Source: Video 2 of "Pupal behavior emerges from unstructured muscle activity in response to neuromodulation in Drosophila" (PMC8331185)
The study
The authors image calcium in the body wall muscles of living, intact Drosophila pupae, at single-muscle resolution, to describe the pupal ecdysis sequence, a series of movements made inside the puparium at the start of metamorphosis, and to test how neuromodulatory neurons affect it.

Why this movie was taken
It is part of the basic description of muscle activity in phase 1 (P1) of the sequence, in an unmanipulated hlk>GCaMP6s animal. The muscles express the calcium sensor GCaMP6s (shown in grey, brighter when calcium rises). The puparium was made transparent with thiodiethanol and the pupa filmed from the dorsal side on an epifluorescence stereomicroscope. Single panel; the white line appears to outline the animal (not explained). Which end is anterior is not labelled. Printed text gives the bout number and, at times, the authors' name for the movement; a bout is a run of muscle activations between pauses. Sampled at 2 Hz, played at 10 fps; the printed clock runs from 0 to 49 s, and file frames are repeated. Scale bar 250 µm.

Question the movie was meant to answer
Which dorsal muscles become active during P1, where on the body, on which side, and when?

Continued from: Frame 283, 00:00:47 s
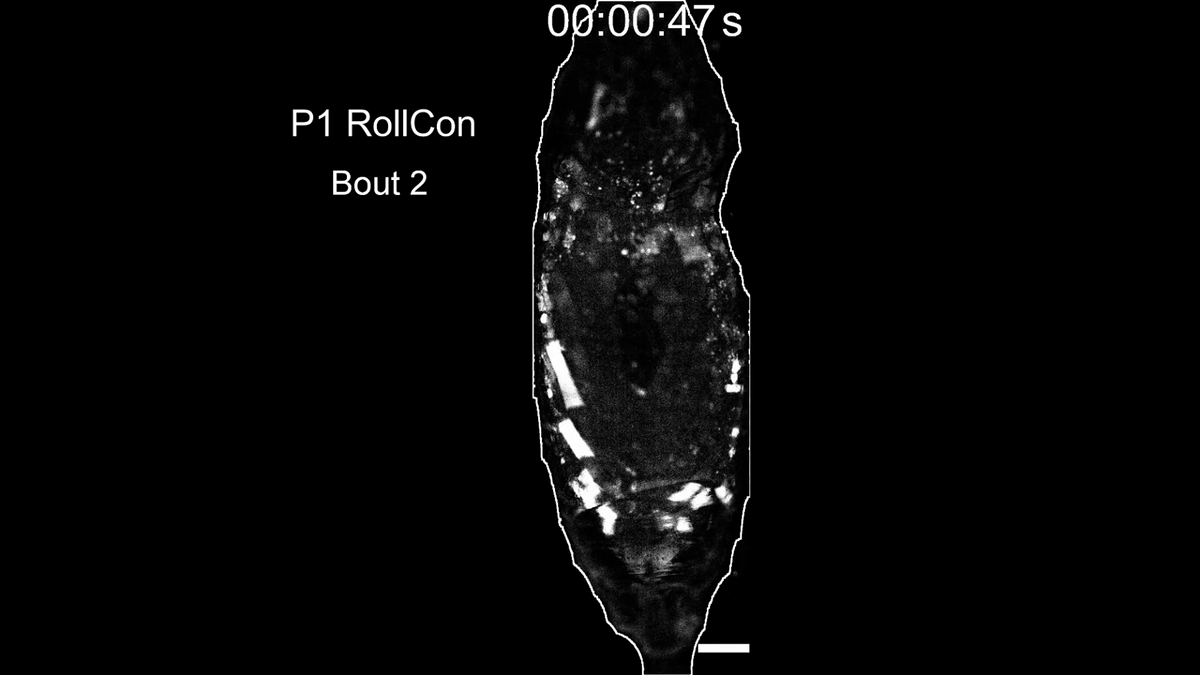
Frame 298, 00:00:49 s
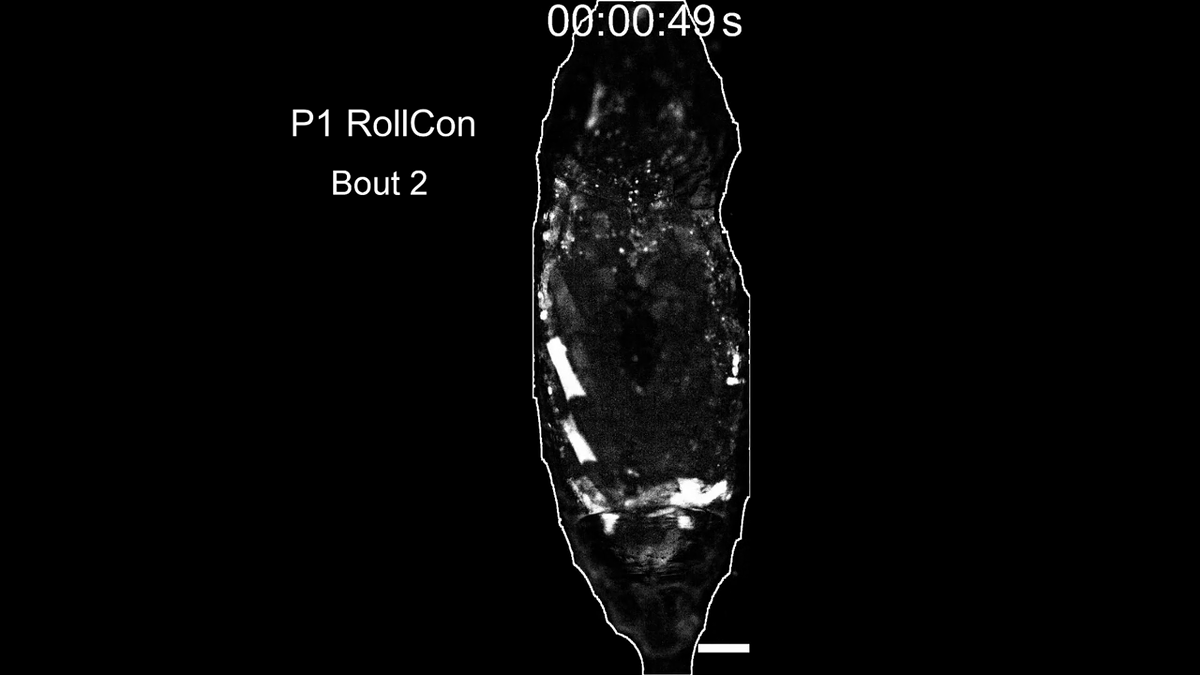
The second rolling contraction begins to release at the rear while its front still shortens, repeating bout 1's sequence on the other flank. The second strap stays saturated and its rear end draws further forward. The first strap narrows and loses GCaMP6s signal at its forward end by 49 s, and the terminal group on this flank fades sooner, so drive is probably ending from the rear forward. One segment ahead of the wave, a long, faint muscle is now discernible, suggesting weak recruitment, but it never becomes strongly active before the movie ends.

Across the midline, the terminal crease opens and the bright patches merge, while the oblique band broadens into a striated sheet joining them. The sheet is probably muscle uncovered by unfolding, perhaps with rising calcium too. The anterior pair is nearly dark. Across the two bouts, bilateral posterior lifts precede one-sided forward waves that switch flanks.

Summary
The pupa moves inside its rigid case by driving segmental body wall muscles left over from the larva; GCaMP6s reports which ones its motor circuits recruit. Two bouts follow a similar plan. Each opens with a lift: terminal muscles at the presumed posterior activate on both flanks (0-10 s; 30-36 s), and recruitment then spreads to one strap per side in the next segment, out of step. Both straps dim, one is re-driven, and a one-sided rolling contraction moves forward.

In bout 1, successive straps activate at about 13, 19 and 20-20.5 s; the third muscle stays saturated past 30 s while the rear clears, so bout 2 begins before bout 1's calcium has gone. The next segment forward on that flank lights only at about 37 s, probably the late front of the same wave. Bout 2 rolls on the opposite flank, with straps rising at about 39 and 43 s and a third only faint by 49 s. Rear edges draw forward as muscles shorten, probably bending or rolling the abdomen. One-sided anterior activity at the start of the movie was probably the end of a still earlier wave.

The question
The movie answers this partly. Timing and side are clear: lifts recruit terminal dorsal muscles bilaterally (5, 10, 31, 36 s), and rolling contractions recruit successive dorsal straps on one flank (16-25 s), then the other (42-49 s; compare 30 with 49 s). If the narrow, clear end is posterior and the image is not mirrored, bout 1 rolls on the right and bout 2 on the left, both moving forward. That matches earlier work, in which abdominal lifting starts this phase and anteriorly directed waves alternate sides (PMC5720592; PMC4581697). Anterior muscles act on the left during bout 1 (0, 16 s) and on the right during bout 2 (38-42 s).

Muscle identities and segment numbers remain unknown. Saturation hides peak timing, lateral and ventral muscles are largely unseen, and two bouts in one animal cannot by themselves show regular alternation.

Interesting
1. Anterior activity lies opposite the current roll in both bouts, which is what overlapping waves on alternating flanks would give. A lateral-view bout from this study supports this: its wave reaches the anterior and stays bright there as the rear restarts. The long gap here (20.5 to 37 s) leaves a separate anterior drive, perhaps with crossed coordination, possible. Recordings of many bouts, tracking each segment, would distinguish them.

2. The roll takes the flank whose strap trailed in the preceding lift. Put the other way, the strap that leads lies on the flank of the previous roll (inferred for bout 1). Lingering excitability there might set, or merely reveal, the alternation. With two bouts, confidence is low. Count many bouts, then activate one side's motor neurons optogenetically during the lift.

3. Forward steps vary: about 6 s, then under 2 s, then probably 16 s in bout 1; about 4 s in bout 2, whose third step stays weak. Sensory feedback from the contracting segment behind might set the delay. This is speculative: in crawling larvae, coordinated propagation does not require sensory input (PMC3616270). Silence proprioceptors and compare delays, ideally while imaging motor neurons.

